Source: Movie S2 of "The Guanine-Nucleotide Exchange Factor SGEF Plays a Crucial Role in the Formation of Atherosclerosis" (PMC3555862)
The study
The authors made mice lacking functional SGEF, an exchange factor for the small GTPase RhoG, and used them to study atherosclerosis and how endothelial cells respond when their surface receptor ICAM-1 is clustered.

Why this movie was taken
It is the SGEF−/− half of a pair; Movie S1 shows wild-type cells. Primary mouse aortic endothelial cells (MAECs) from SGEF−/− animals were treated with TNF-α and overlaid with polystyrene beads (5 µm for the biosensor experiments) coated with anti-ICAM-1 antibody, which cluster ICAM-1. The cells express, by adenovirus, a YFP-tagged fragment of ELMO, an effector of RhoG; its local recruitment is used as a read-out of local RhoG activation. Single grayscale panel, labelled "MAEC SGEF-/- ELMO-YFP"; brighter means more YFP fluorescence. An arrow added by the authors marks the location of an attaching bead. Time-lapse; no clock or scale bar is visible in the two frames supplied, and the frame interval is not stated.

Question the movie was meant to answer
In cells without SGEF, does ELMO-YFP fluorescence change at the site of an attaching anti-ICAM-1 bead, and if so, when and where?

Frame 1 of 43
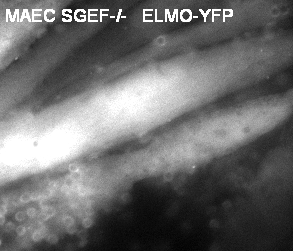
These aortic endothelial cells, primed with TNF-α to raise surface ICAM-1, are being offered anti-ICAM-1 beads that stand in for an adhering leukocyte. In normal endothelium, ICAM-1 clustered by a leukocyte signals through its cytoplasmic tail; other work places SGEF there, loading RhoG with GTP so that actin-rich membrane rises as a cup around the attached cell. Active RhoG binds ELMO, so ELMO-YFP should shift from cytosol to membrane where RhoG switches on. The test is whether this still happens without SGEF, through another exchange factor perhaps.

At the start, most of the probe appears diffuse in long, roughly parallel cells, expressed unevenly as adenoviral delivery would produce. The brightest cell is saturated across its thick middle, probably around the nucleus, so modest recruitment there would be hidden. Small dark spots in the cytoplasm exclude the probe and could be vacuoles or indentations under beads.

The field is not bead-free in appearance: bright rings crowd one cell's end and a few lie along cell margins. They could be probe around beads attached earlier, but membrane folded around a bead, or bead optics, could also make a ring. With no arrow yet and no earlier frame, they do not establish RhoG activation; a new attachment, followed over time, is needed.

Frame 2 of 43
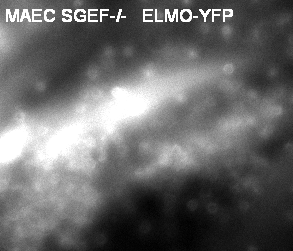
The endothelial cells show no local RhoG response that can be read from this step, because the whole field changed at once. Recruitment of ELMO by active RhoG should build up at individual bead contacts, whereas here the cell outlines, the crowded rings at one cell's end and the dark spots all blur or vanish together. A focus shift, probably toward the upper cell surface and perhaps caused by adding beads, would explain this. The brightest cell's probe now looks split into several saturated masses and its neighbour looks patchy, but thick regions seen from another plane would give that too, so I would not claim retraction.

New rings and blurred spots lie across the cells, consistent with newly arrived or refocused beads. Several also sit over the nearly probe-free area, as some did at the start. That favours bead optics or bead fluorescence over ELMO-YFP recruitment, so a ring alone is weak evidence of active RhoG. This frame is a better baseline only if focus now holds.

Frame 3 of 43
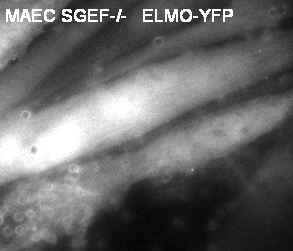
The endothelial cells have kept their long, parallel shape, and most ELMO-YFP is again diffuse through their cytoplasm, so the previous blur reflected focus, not retraction. Margins, dark spots and the crowded rings at one cell's end all sharpen together, and the patchy neighbour looks smooth again. RhoG activation at a bead would not do this.

The brightest cell still holds separate saturated masses in this sharper plane, so focus alone may not explain the split I noted before. They are probably thick regions, perhaps perinuclear, holding more probe, or overlapping cells. A small dark spot between them excludes probe, as a vacuole or a surface indentation would.

Distinct rings lie at this cell's margin and beside it on its neighbour, and may be attached beads. Without SGEF, another exchange factor could still activate RhoG there, but the refocusing hides when the rings formed, and no arrow marks an attachment. Recruitment therefore remains untested; this plane is the more useful baseline.

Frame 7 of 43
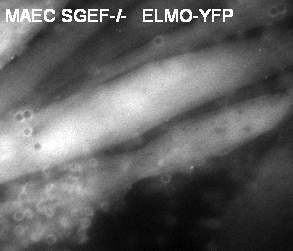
The SGEF-deficient endothelium is capturing beads, but it shows no sustained ELMO-YFP gain at the new contacts. Beside the ring already on the brightest cell's margin, a second bead appears, then a third settles against the first. All three stay, consistent with anti-ICAM-1 holding them to the surface, so early attachment probably does not need SGEF.

Each newcomer is ringed when first seen, and the rings then brighten and dim without building up. Recruitment by RhoG should follow ICAM-1 clustering and grow, unless it is faster than the frame interval, so bead optics or displaced cytoplasm explain these rings better. Their dark centres resemble the older dark spot, making a bead indentation there more likely than a vacuole.

The brightest cell's saturated masses dim into more continuous cytoplasm, supporting thick regions rather than separate bodies. Bleaching or focus probably contributes, so slight recruitment could be missed. With no arrow yet, these contacts need longer following.

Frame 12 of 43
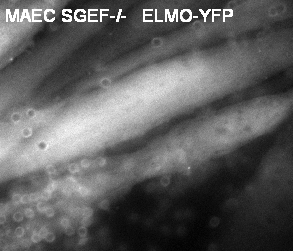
The SGEF-deficient cells keep their beads, but ELMO-YFP still does not visibly build up at them, so I see no evidence of RhoG activation. The touching pair on the brightest cell's margin moves apart by nearly one bead width, while the third bead barely shifts, so capture does not lock beads in place. The endothelial surface may carry them on ICAM-1 coupled to moving actin, or they may simply roll.

A new bead appears farther along this same margin partway through and stays. Its ring is faint at first and clearer now, as progressive recruitment would be, but rings across the crowded end sharpen too, and one lies over the nearly probe-free area. Focus probably explains most of that gain.

The dark indentation drifts about half a bead width along the cell, with a bright edge on one side only; displaced cytoplasm or optics could produce this. The saturated masses merge further into one band, again favouring thick cytoplasm over separate bodies. No arrow has appeared; the new margin bead is worth following.

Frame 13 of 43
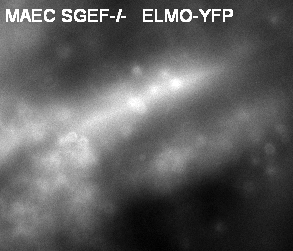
The endothelial cells give no readable RhoG response here: margins, the dark indentation and nearly all the bead rings blur at once, which local recruitment of ELMO-YFP could not do. As at the second frame, the plane probably moved, perhaps as beads were added, so the margin bead I wanted to follow is lost for now, not shown to detach.

The brightest cell shows several small, round bright masses in a row along a narrower band. They are not much larger than beads and mostly do not lie where its broad saturated masses were at the start, so they are not clearly the same structures returning. Beads on the upper surface seen out of focus, or raised parts of this or an overlapping cell, would explain them.

A lobed clump now stands out between this cell and the crowded end. Heaped beads or cell surface at this height would explain it; a ruffle driven by RhoG is possible but unsupported. Small rings beside the neighbouring cell's tip are probably beads newly arrived or newly in focus. Without SGEF, activation at a bead remains untested until focus returns.

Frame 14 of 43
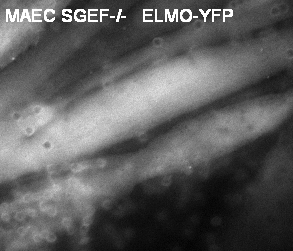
The SGEF-deficient cells again show long, smooth-edged bodies with ELMO-YFP diffuse through their cytoplasm, so the lost detail was a matter of focus, not of the cells rounding or detaching. The brightest cell is now a broad, even band without separate masses, which puts those masses at another height. The lobed clump is no longer distinct, making heaped beads or surface out of this plane likelier than a RhoG-driven ruffle.

The beads held before the blur are still here, each within about a bead width of its earlier place, so capture survived whatever disturbed the focus. The dark indentation on the brightest cell gains no obvious bright rim, and the margin bead I was following is no brighter at its edge than before.

What is new is a probe-rich patch, about three bead widths across, around two of the three older margin beads, one with a bright crescent. The patch is clearly brighter against its surroundings than before the blur. This could be local ELMO recruitment or a ruffle around attached beads, but it spreads between and beyond them rather than hugging each one, and the third bead at its edge lacks it, so a thick or overlapping cell edge rising there is at least as likely. No arrow marks an attachment yet, so RhoG activation at a new contact remains untested.

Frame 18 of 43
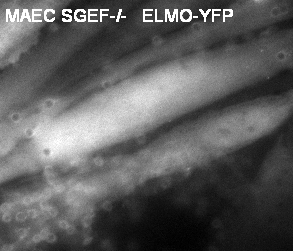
The brightest SGEF-deficient cell appears to be gathering its cytoplasm toward one end, probably by shortening or thickening there. Its band used to continue evenly past the dark indentation. Over several frames the far part dims while ELMO-YFP brightens just inside the indentation, until a blunt boundary forms. Because this gain is many beads wide and extends into the cell body, bulk redistribution explains it better than RhoG activation at a bead, although focus may add to it.

The nearby probe-rich patch fades while its beads remain. The bright crescent weakens with it, then a ring shows best beside the newly bright cell end. That tracks surrounding cytoplasm, weakening the case for recruitment. One patch bead and the indentation shift by about a bead width in different directions, suggesting local surface movement or rolling rather than field drift.

In the neighbouring cell, two steady dark spots inside a brighter oval may be nucleoli in a nucleus, not beads. Still no arrow marks a new attachment.

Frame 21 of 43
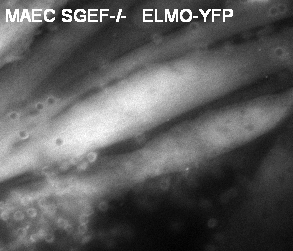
The bright cell end is drawing back toward its own cell body or thinning, and the dark indentation shifts inward with it by about two bead widths. The neighbour's presumed nucleoli hardly move, so this is not field drift. An ICAM-1-held bead coupled to retracting cortex would behave this way, though rolling is possible.

ELMO-YFP brightness at that end peaks early, then the blunt boundary softens as the far part brightens again. This weakens my idea that cytoplasm was steadily gathering there; it may have redistributed only briefly, or the far part may be an overlapping cell changing height. The indentation gains no clear bright rim.

Several beads now line the near margin. One, already faintly ringed, acquires a brighter, complete ring and stays beside the cell, the best candidate for local RhoG activation so far. Yet a ring over the nearly probe-free area also strengthens, so focus or bead optics could explain it. No arrow marks an attachment, so SGEF-independent activation remains unproven.

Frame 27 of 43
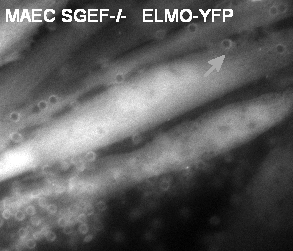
The SGEF-deficient endothelium now meets the arrowed bead, but shows no clear RhoG response yet. The arrow precedes the contact: a faint trace appears at the brightest cell's far margin, becomes a broad bright halo over 40% brighter than its surroundings, then resolves into a thin ring around a dark centre, only about a quarter brighter. ELMO recruited by active RhoG should strengthen as ICAM-1 clusters; sharpening with a loss of brightness better fits a bead settling into focus. A second bead landing farther along this margin and several unarrowed beads look similar. An older bead near the far margin wears a one-sided bright crescent for a few frames, then loses it, so any recruitment there was brief. The next frames must separate delayed recruitment from none.

The dark indentation creeps along the cell at first, then appears to leap about three bead widths in one frame and fades, and by the last frame has slipped slightly back. The margin beads and presumed nucleoli barely move, which argues against my earlier retraction idea. If this is one bead, rolling or drifting on a loose tether fits the leap better than steady transport by the surface. The near-margin candidate ring dims, weakening its case for RhoG activation. The band's far part brightens, fades and brightens again, probably thick or overlapping cytoplasm changing height rather than bead signalling.

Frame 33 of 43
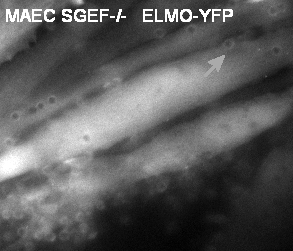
The SGEF-deficient endothelium holds the arrowed bead but still mounts no visible RhoG response. Over six frames the bead stays within about a bead width of its contact, while its ring fluctuates and ends dimmer, from about 25% to about 15% above its surroundings. Delayed recruitment of ELMO should have strengthened it, so this contact favours none, although weak activation could be lost in focus drift and bleaching. Older margin beads also lose bright rims and end mostly as dark spots, so ring brightness probably follows focus.

On the brightest cell, the dark indentation reverses. It becomes very faint for two frames but can still be picked out slipping back along the path it came by, nearly two bead widths in all, and is then distinct again and stays. A bright patch lies just ahead of it for a single frame, and it gains no lasting bright rim. Going out and back along one line suggests a bead rolling or swinging on the surface rather than steady one-way transport by actin, although a different bead cannot be excluded while it is so faint.

Late bright streaks appear among beads at both margins of this cell. Local ELMO recruitment or ruffling is possible, but their irregular shape and one or two frames' duration fit shifting beads or folded surface equally well.

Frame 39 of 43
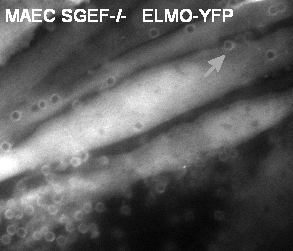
The SGEF-deficient endothelium keeps the arrowed bead at its contact, but still shows no bead-specific ELMO-YFP gain. Its ring is clearer than before, yet rings across the crowded end and over the nearly probe-free area sharpen too, so returning focus explains this better than late RhoG activation.

At the brightest cell's near margin, the bright streak resolves within a few frames into a bead whose ring stays brighter than most, beside a dimmer one. This corrects my view of that streak as one- or two-frame flicker. Local ELMO recruitment through another exchange factor is possible, but the ring fluctuates without steady growth, and stacked beads or adjacent bright cytoplasm could account for it. The far-margin streak likewise gives way to a single ringed bead.

A new bead settles on the near margin without gaining a lasting bright rim. The dark spot on the same cell moves gradually along it by about one and a half bead widths while the presumed nucleoli stay put, so beads probably do roll or ride the local surface.

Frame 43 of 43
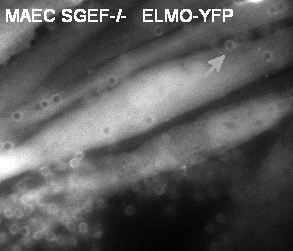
The SGEF-deficient endothelium still holds the arrowed bead at the last frame, with no lasting ELMO-YFP gain around it: the ring stays thin and fluctuates as before, 14 to 20% above its surroundings. Without SGEF, clustered ICAM-1 apparently activates little RhoG here, if any. Other exchange factors are not ruled out, since weak recruitment could hide under focus changes and bright cytoplasm, and showing that SGEF is required needs the wild-type movie.

The touching pair on the brightest cell's near margin blurs, becomes one S-shaped line, then separates again into a bright bead and a dimmer one. This makes the earlier streak there probably two bead rims seen at changing focus, not an ELMO-rich ruffle. Another bead's one-sided bright patch lasts one frame.

The dark spot on this cell jitters forward by only about half a bead width. The presumed nucleoli shift by a quarter to nearly half a bead width, in different directions, so this interval alone does not separate a moving bead from small movements of the cells. More dark spots line cell margins without bright rims, either beads or small gaps between cells.

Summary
In TNF-α-primed endothelium, anti-ICAM-1 beads imitate adhering leukocytes. In other work, SGEF activates RhoG and helps form actin-rich protrusions on the upper surface of endothelial cells (PMC4954681), and RhoG binds ELMO (PMC7351999). This movie follows that response without SGEF. Times are frame numbers, since the interval is not given.

ELMO-YFP stayed mostly diffuse in long, parallel cells from frame 1 to 43. Beads gathered at the brightest cell's margin by frame 7, and many remained, so capture probably does not need SGEF. Whole-field blurring at frames 2 and 13 reflected focus. A probe-rich patch around two margin beads at frames 14–15 faded within a few frames. From about frame 16, the probe in the brightest cell became uneven over a region many beads wide, too broad for signalling at one bead. The arrowed bead settled at frames 24–27 and stayed near its contact to frame 43, its thin ring fluctuating without lasting gain. No clear cup rose around it. The cells did not round up or detach.

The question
I saw no sustained, bead-specific ELMO-YFP increase at the arrowed contact. A halo about 44% above its surroundings at frame 26 became a ring about 26% above at frame 27, then 9–25% above until frame 43. Rings over the nearly probe-free area and the crowded cell end sharpened in the same frames, so focus or bead optics explain these changes best. A brighter near-margin bead, at frames 34–43, also lacks steady growth.

The paired wild-type movie (S1) shows what recruitment looks like. At its arrowed site the probe rises from about 1.4 times its surroundings at frame 7 to about 2.6 times at frame 13, then forms a broad bright cup around beads that lasts to frame 76. A second bead there goes from about 1.1 to 2.2 times in one frame. In one refocused wild-type frame, thin rings appear across the field, even where no probe-bearing cell lies, which supports reading thin rings as bead optics. A cup of that strength would have been visible on the arrowed SGEF-deficient bead. The pair therefore fits SGEF driving most RhoG activation at clustered ICAM-1. It is one field of each genotype, with different probe levels, and a wild-type bead on a neighbouring cell has only a weak rim, so cells vary. Weak or brief activation by another exchange factor is not excluded; Trio, for example, is reported to activate RhoG after ICAM-1 clustering (PMC8467920).

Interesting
1. A dark spot, probably a bead, moves back and forth along the brightest cell: it leaps about three bead widths near frame 25, slips back nearly two by frame 31 and advances more than two by frame 43, while the neighbour's presumed nucleoli move much less overall. Reversal fits rolling or a loose tether better than steady one-way carriage by ICAM-1 linked to actin. I am moderately sure of the movement, since the spot is faint at frames 25–29, and less sure of the cause. Tracking marked beads with labelled actin, with and without actin inhibitors and with control-antibody beads, would test this.

2. Many beads lie along cell margins. ICAM-1 may be enriched there, or beads may settle in grooves. I am fairly sure of the pattern, unsure why. ICAM-1 and junction staining, three-dimensional imaging and control beads would separate these.

3. The neighbour's presumed nucleus stands out as a brighter oval with two dark spots, clearest at frame 43. The ELMO fragment may enter nuclei but avoid nucleoli, or the cell may simply be thickest there. Confidence is low; a DNA stain, confocal sections and YFP alone would test it.

